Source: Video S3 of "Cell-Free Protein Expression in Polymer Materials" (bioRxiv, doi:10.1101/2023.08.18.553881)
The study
The authors embed freeze-dried cell-free protein synthesis (CFPS) reactions, made from E. coli lysate plus DNA, in polymers cast with solvent or heat, then add water and test whether DNA-encoded functions still work. There are no living cells in the film.

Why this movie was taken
It is one of a set of films made with different DNA (none, sfGFP, mRuby, or both). This one holds plasmid DNA encoding the red fluorescent protein mRuby, and no sfGFP DNA. CFPS powder was crushed in PLGA dissolved in acetone, and a 10 µl drop was dried on a chamber slide and covered with water. The whole film is shown as stitched tiles from an inverted widefield microscope (10x, 37°C). Merged channels: DIC (grey, film morphology), green (sfGFP channel, labelled suGFP) and red (mRuby channel, labelled AF568). 25 frames, one per hour, 0 to 24 h on the printed clock. Scale bar 500 µm.

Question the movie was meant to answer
After water is added, do the film's appearance and its signal in the green and red channels change, and if so when and where?

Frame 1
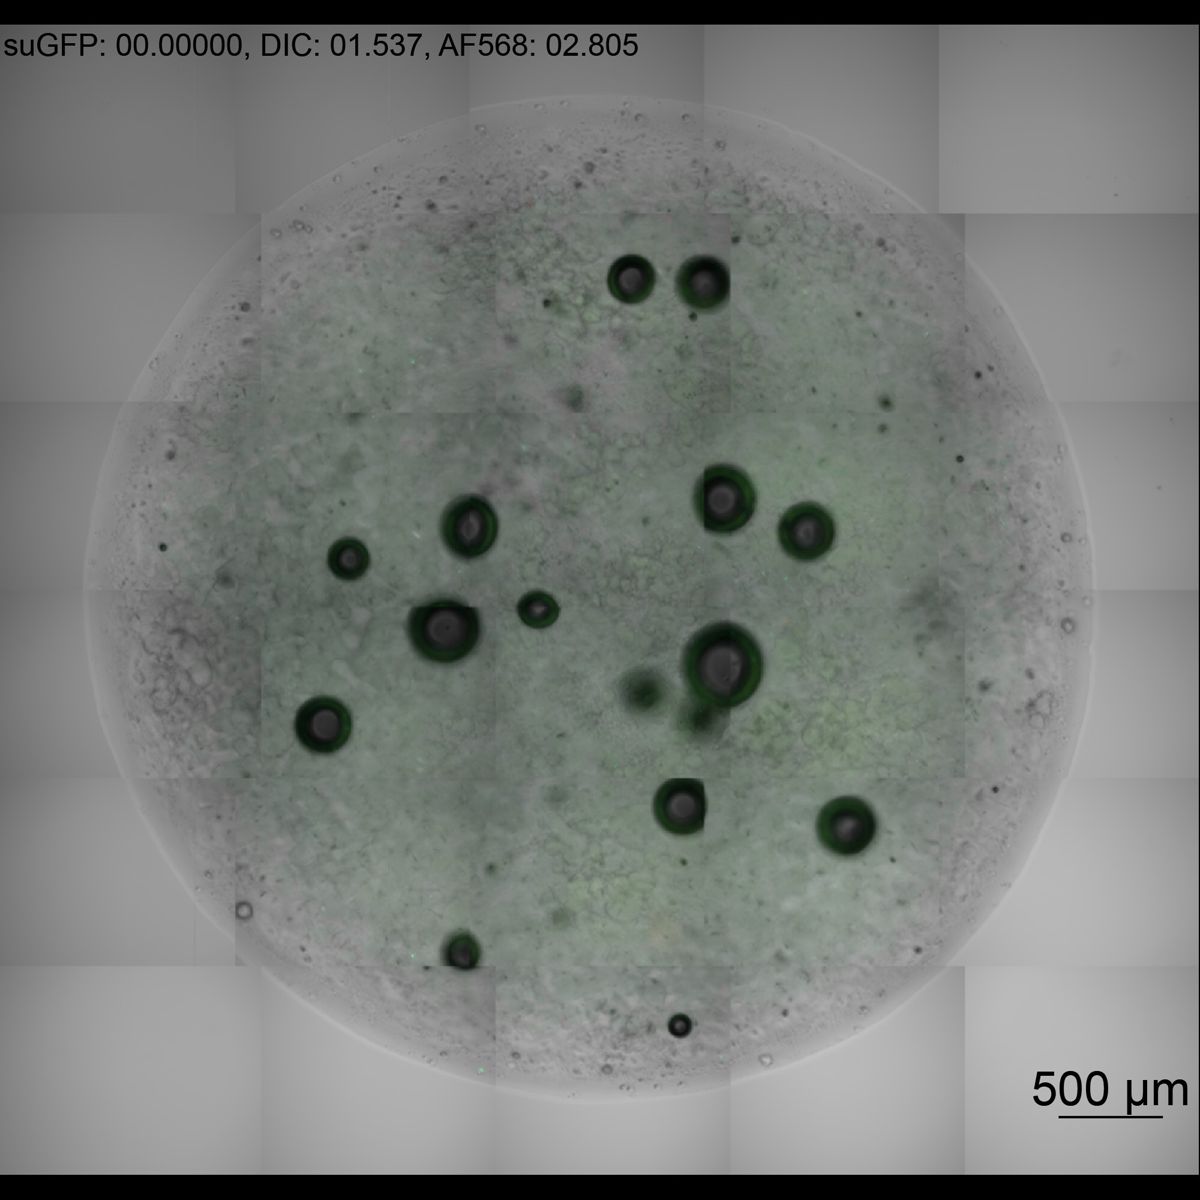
This is a cell-free system: E. coli lysate supplies ribosomes, tRNAs, translation factors and metabolic enzymes, and the reaction mix supplies nucleotides, amino acids and an energy source. Freeze-drying halts this machinery, and here the powder is locked in PLGA cast from acetone. Water should dissolve the solutes and let polymerase transcribe the mRuby plasmid and ribosomes translate the message. mRuby must then fold and form its chromophore, which needs oxygen, so signal should lag behind synthesis. The test is whether enzymes and ribosomes survive the solvent and whether water reaches them through a hydrophobic polymer.

At the start, the film is a disc nearly 5 mm across, with lysate-rich material probably making up its granular, cobbled interior and a smoother, polymer-rich margin around it. The dark-rimmed spheres, roughly 100–430 µm wide, are probably gas bubbles trapped in or under the film. The mRuby channel is almost blank apart from faint patches in the lower and right interior, as expected before expression. The interior already gives a diffuse, patchy sfGFP-channel signal; with no sfGFP gene present, this is background, probably autofluorescence from lysate components such as flavins, and serves as the baseline. The film of this set made without any DNA starts with the same glow. Whether water has entered the film yet cannot be told from this frame.

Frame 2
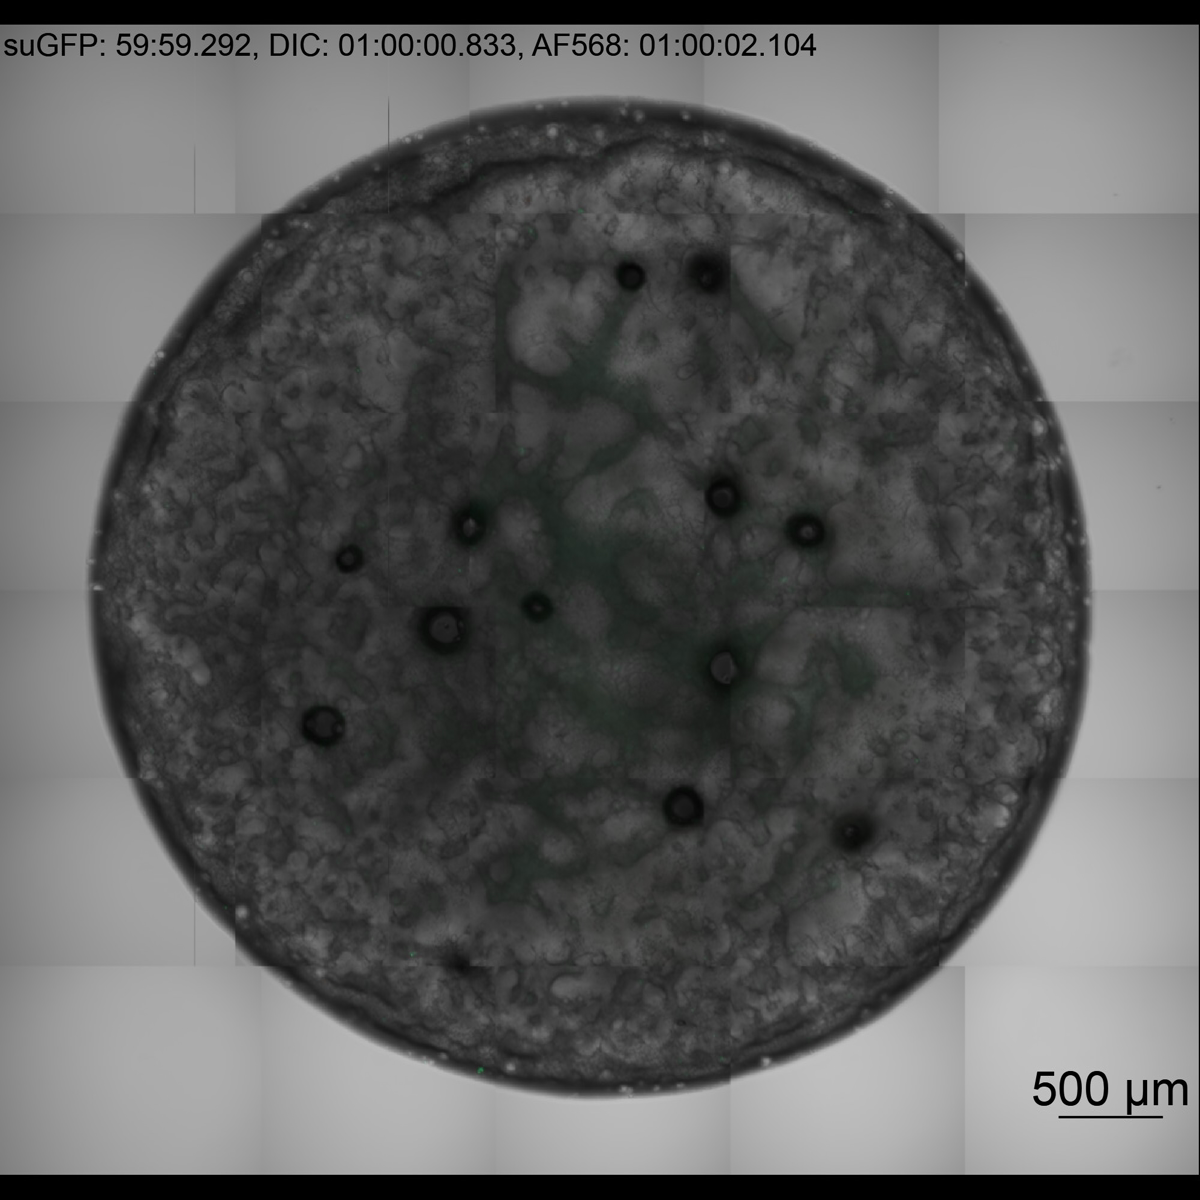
Water has now entered the film and is reorganizing it. Within the first hour the translucent, cobbled interior becomes dark and opaque, packed with rounded lobes, and a thick dark rim forms, yet the diameter barely changes. Probably the salts, sugars and other solutes of the CFPS powder draw in water osmotically, opening pockets in PLGA softened by water and warmth. Water displacing leftover acetone could also make the polymer phase-separate, and either process would create light-scattering interfaces.

The gas bubbles shrink and the small one near the lower margin disappears, consistent with gas dissolving or escaping.

The sfGFP-channel background fades, persisting mainly as faint strands between pale lobes in the centre. These may be remaining lysate-rich regions; lysate dilution or leakage and scattering by the opaque film could both explain the loss. No clear mRuby signal has appeared, so wetting precedes detectable expression, although scattering could hide a weak early product.

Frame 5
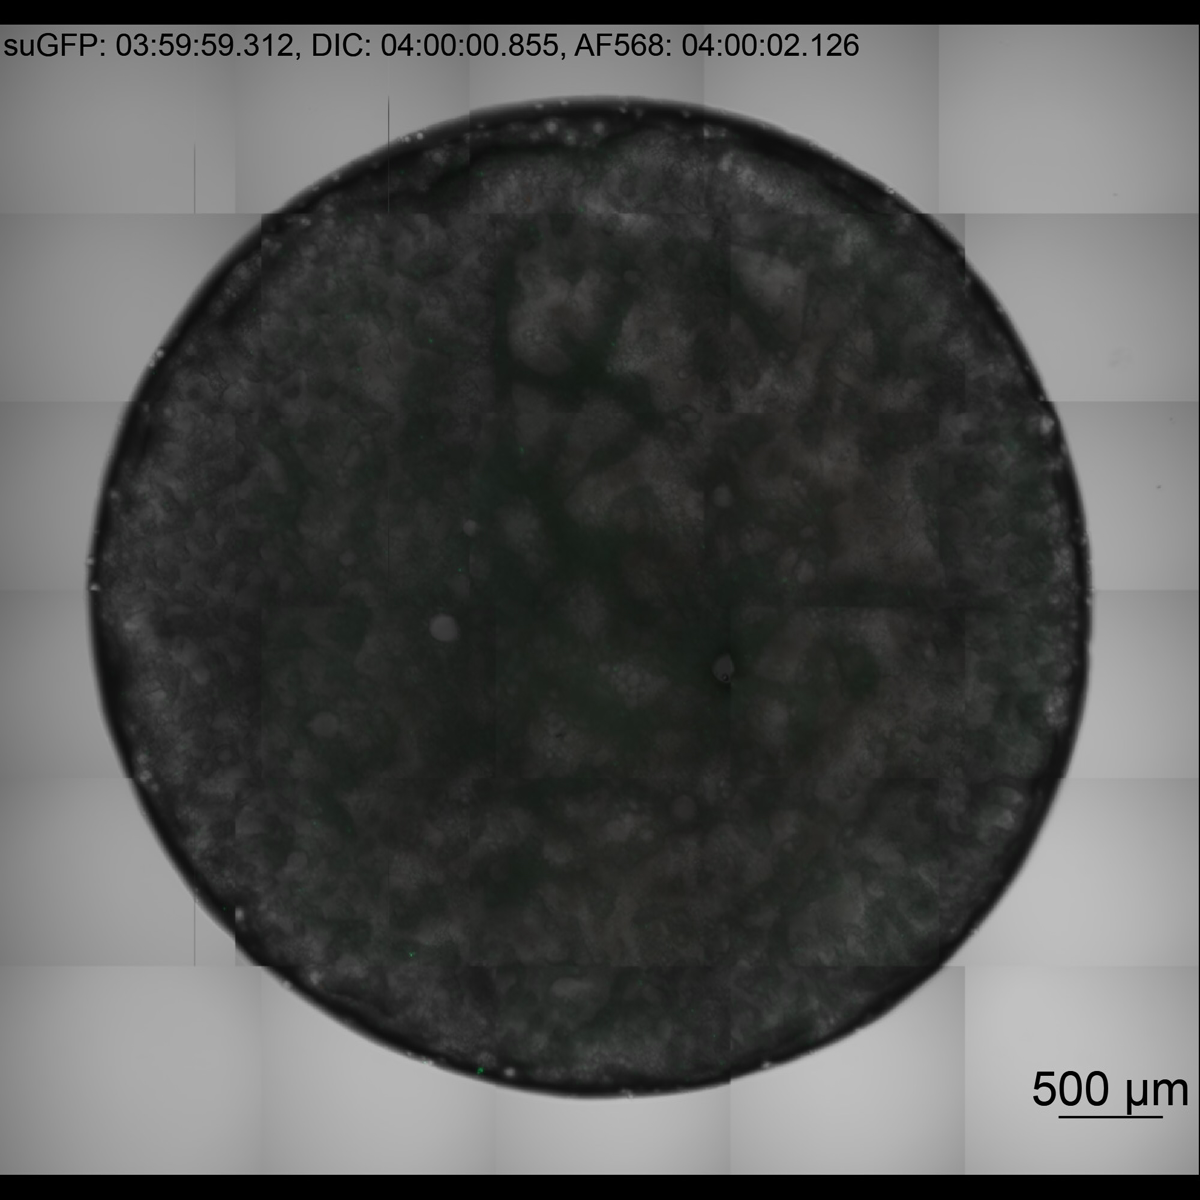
Water keeps working into the film, and the gas cavities are probably flooding. From 1 to 4 h the dark-rimmed bubbles lose their rims progressively, and by 4 h several sites hold only pale discs, with one near the centre still keeping a partly dark edge. A gas-polymer boundary bends light strongly and a water-polymer boundary much less, so gas has probably dissolved and water taken its place in holes the PLGA still holds open.

The interior also darkens steadily and its lobes blur, while the diameter stays constant. This fits internal pore formation: water-filled microdomains multiply and scatter light, as hydrating PLGA is known to do.

A very faint mRuby-channel tint now spreads through the interior, mainly in the paler lobes of the centre and right. The film without DNA carries a tint nearly as strong, so this is probably mostly background rather than matured mRuby. The sfGFP-channel background rises only slightly and begins to extend beyond the strands. In the matching film with sfGFP DNA, that channel has already climbed about fifteen-fold since 1 h. Ribosomes and polymerase can therefore survive the acetone and be working in PLGA by now, and the mRuby film may be translating protein that is not yet fluorescent.

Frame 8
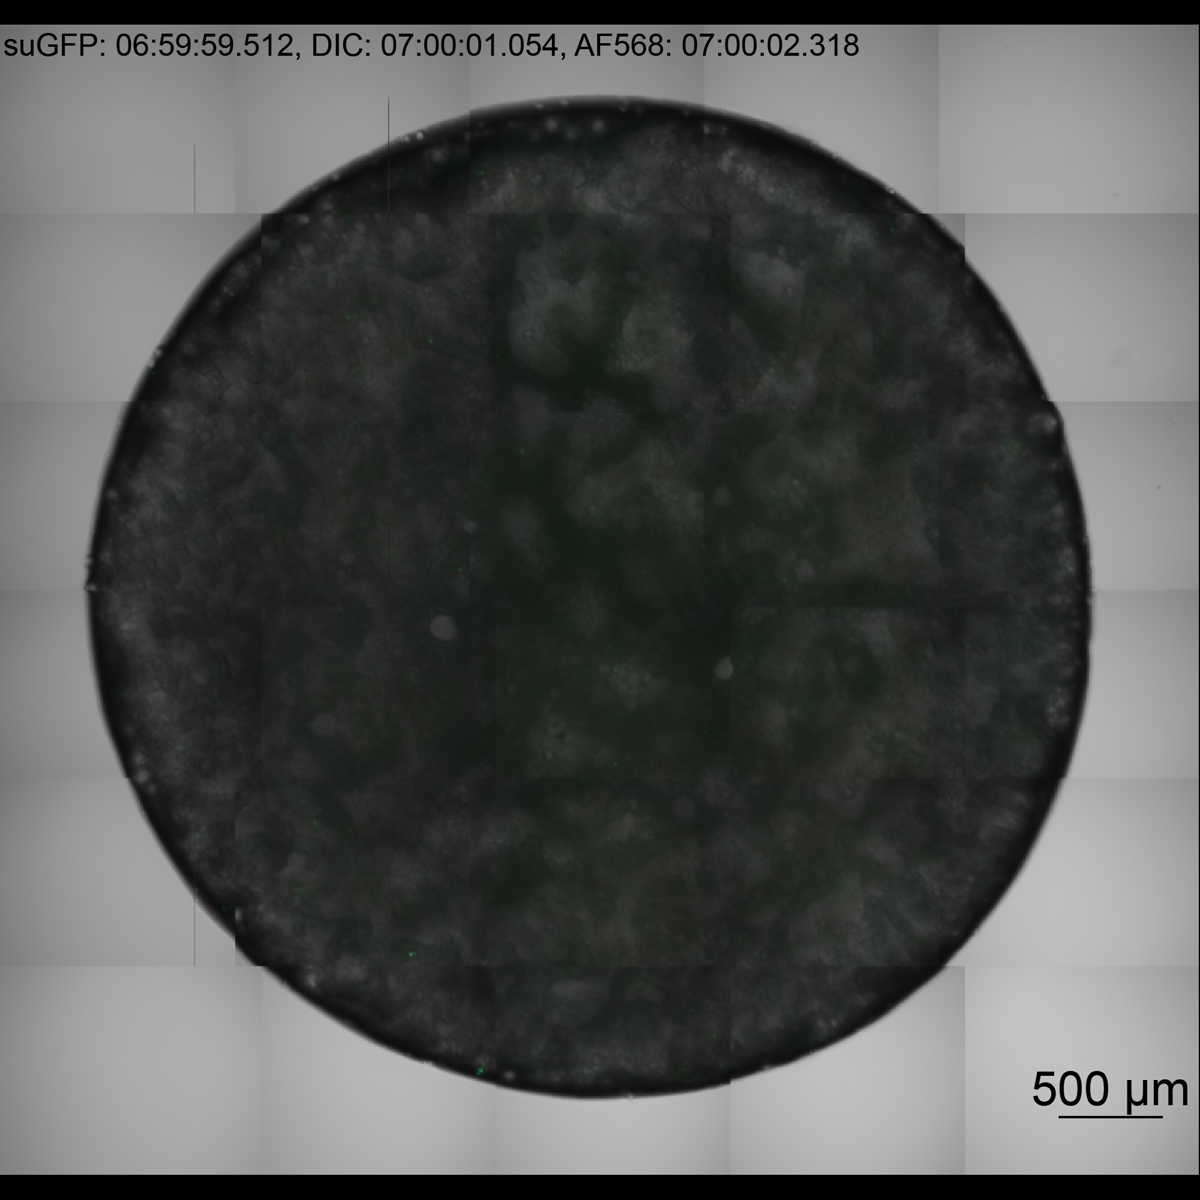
The film has finished flooding its visible gas pockets but shows no convincing mRuby signal. Near the centre, the last bubble loses its dark edge by about 6 h and leaves a pale disc, which supports water replacing gas in a cavity that the PLGA holds open. The interior dims only slightly and its diameter holds, so the fast restructuring has given way to slow hydration.

The faint mRuby-channel tint neither builds nor fades from 4 to 7 h; it only looks weaker in the merge because the sfGFP channel brightens over it. A level signal is not what accumulating mature mRuby would give, and a similar tint in the no-DNA film makes background the simpler reading. mRuby made without a finished red chromophore would not be visible here.

The lysate-rich interior rises steadily in the sfGFP channel, most strongly in the centre. The no-DNA film also rises over these hours, so the signal needs no fluorescent-protein gene and is probably lysate autofluorescence, perhaps flavins becoming oxidized as metabolism runs down.

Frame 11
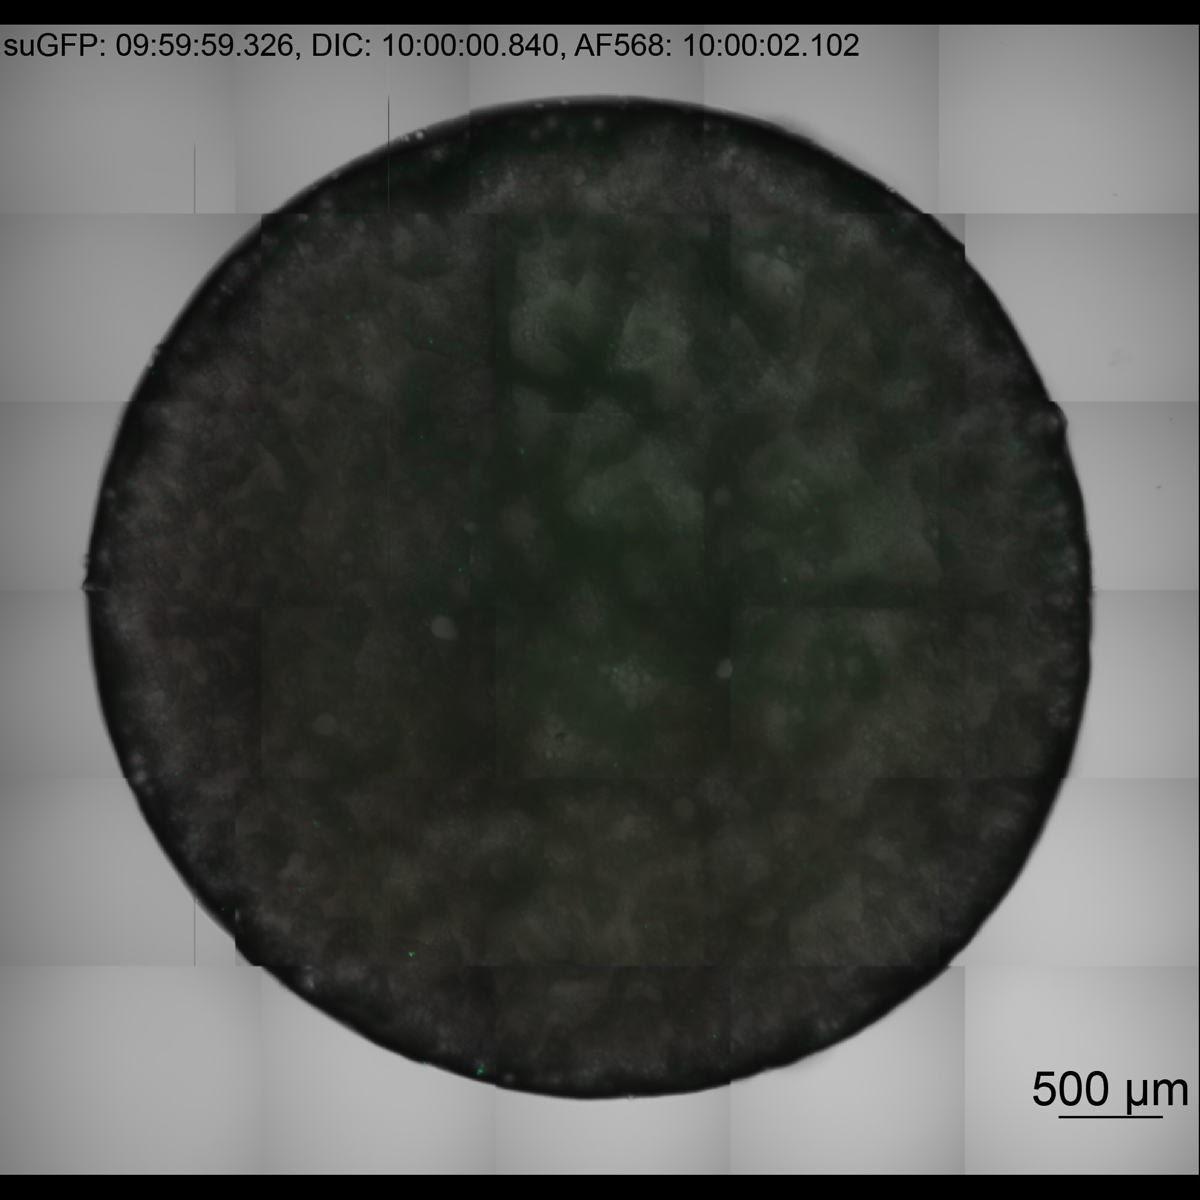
The film is starting to show mRuby, with its structure almost unchanged: the outline and the flooded, pale cavities persist. mRuby-channel signal first lifts above its flat early level at about 9 h, and by 10 h it is roughly three times that level. It is strongest in the lower and right interior, weaker in the upper and left, and barely detectable in the dark rim. The no-DNA film stays flat in this channel over the same hours, so the rise probably depends on the mRuby plasmid.

The lag is long but need not mean that the machinery was dry or idle. The matching sfGFP film is half-lit before 4 h, so embedded powder can wet and translate early. Slow chromophore formation is a better candidate: purified mRuby matures with a half-time of 2.8 h at 37°C (PMC2633614), against about 7 min for sfGFP in yeast (PMC8938947). That alone seems too short for the whole delay, so scarce oxygen or slower mRuby synthesis may add to it.

The sfGFP channel also rises faster now, mostly in the central and right interior. The no-DNA film brightens at least as much at the same time, which favours lysate autofluorescence over a green-emitting form of mRuby. Both rises could follow falling oxygen use by the lysate, with oxygen oxidizing flavins and maturing mRuby, but that is a guess.

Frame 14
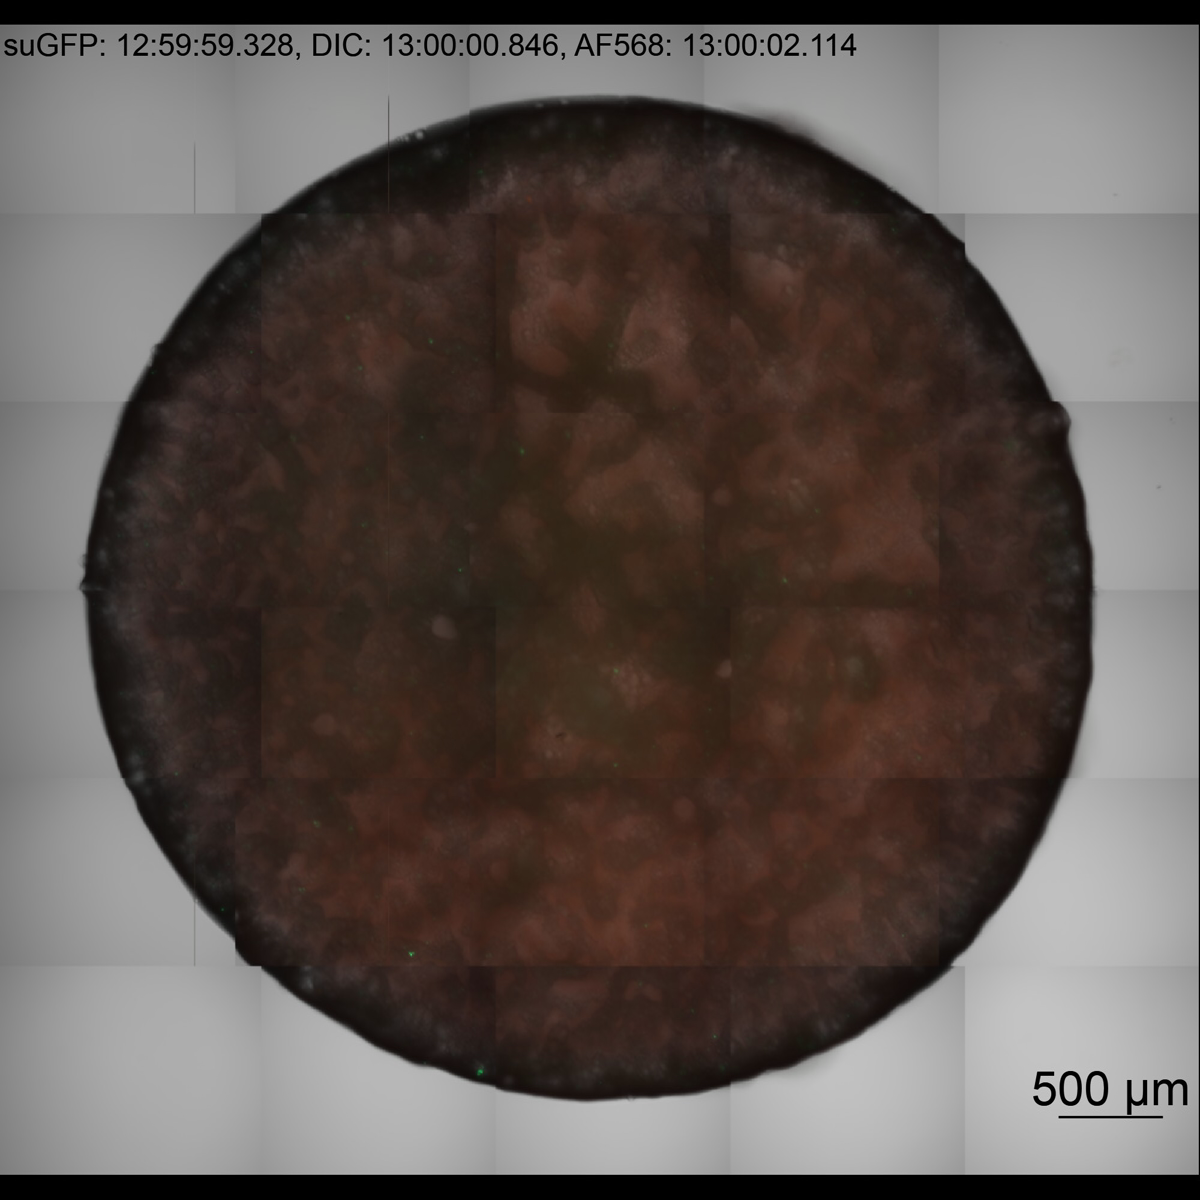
The film is now making visible mRuby throughout its interior. Its signal climbs every hour from 10 to 13 h, with the largest step in the last hour, and has more than quadrupled since 10 h. The no-DNA film gains almost nothing in this channel over these hours, so autofluorescence cannot explain the rise and expression from the plasmid can. The lower and right interior lead, while the centre and left trail by less than an hour, so the film behaves nearly in unison. The dark rim is rising too, though only to about a third to a half of the interior level.

Such a broad, accelerating rise suggests a shared limit lifting everywhere at once. mRuby already made may be maturing together, perhaps as falling oxygen use by the lysate leaves more oxygen for the chromophore; a front of water creeping inward would give a larger delay between edge and centre.

Signal is clearest in the pale lobes rather than the strands I called lysate-rich, so mRuby may have diffused there, or the lobes simply scatter less.

The sfGFP-channel signal has levelled off and remains most evident centrally, as in the no-DNA film, which favours autofluorescence. The upper-right edge blurs, and the blurred material carries a trace of mRuby signal, so softened film is probably bulging out.

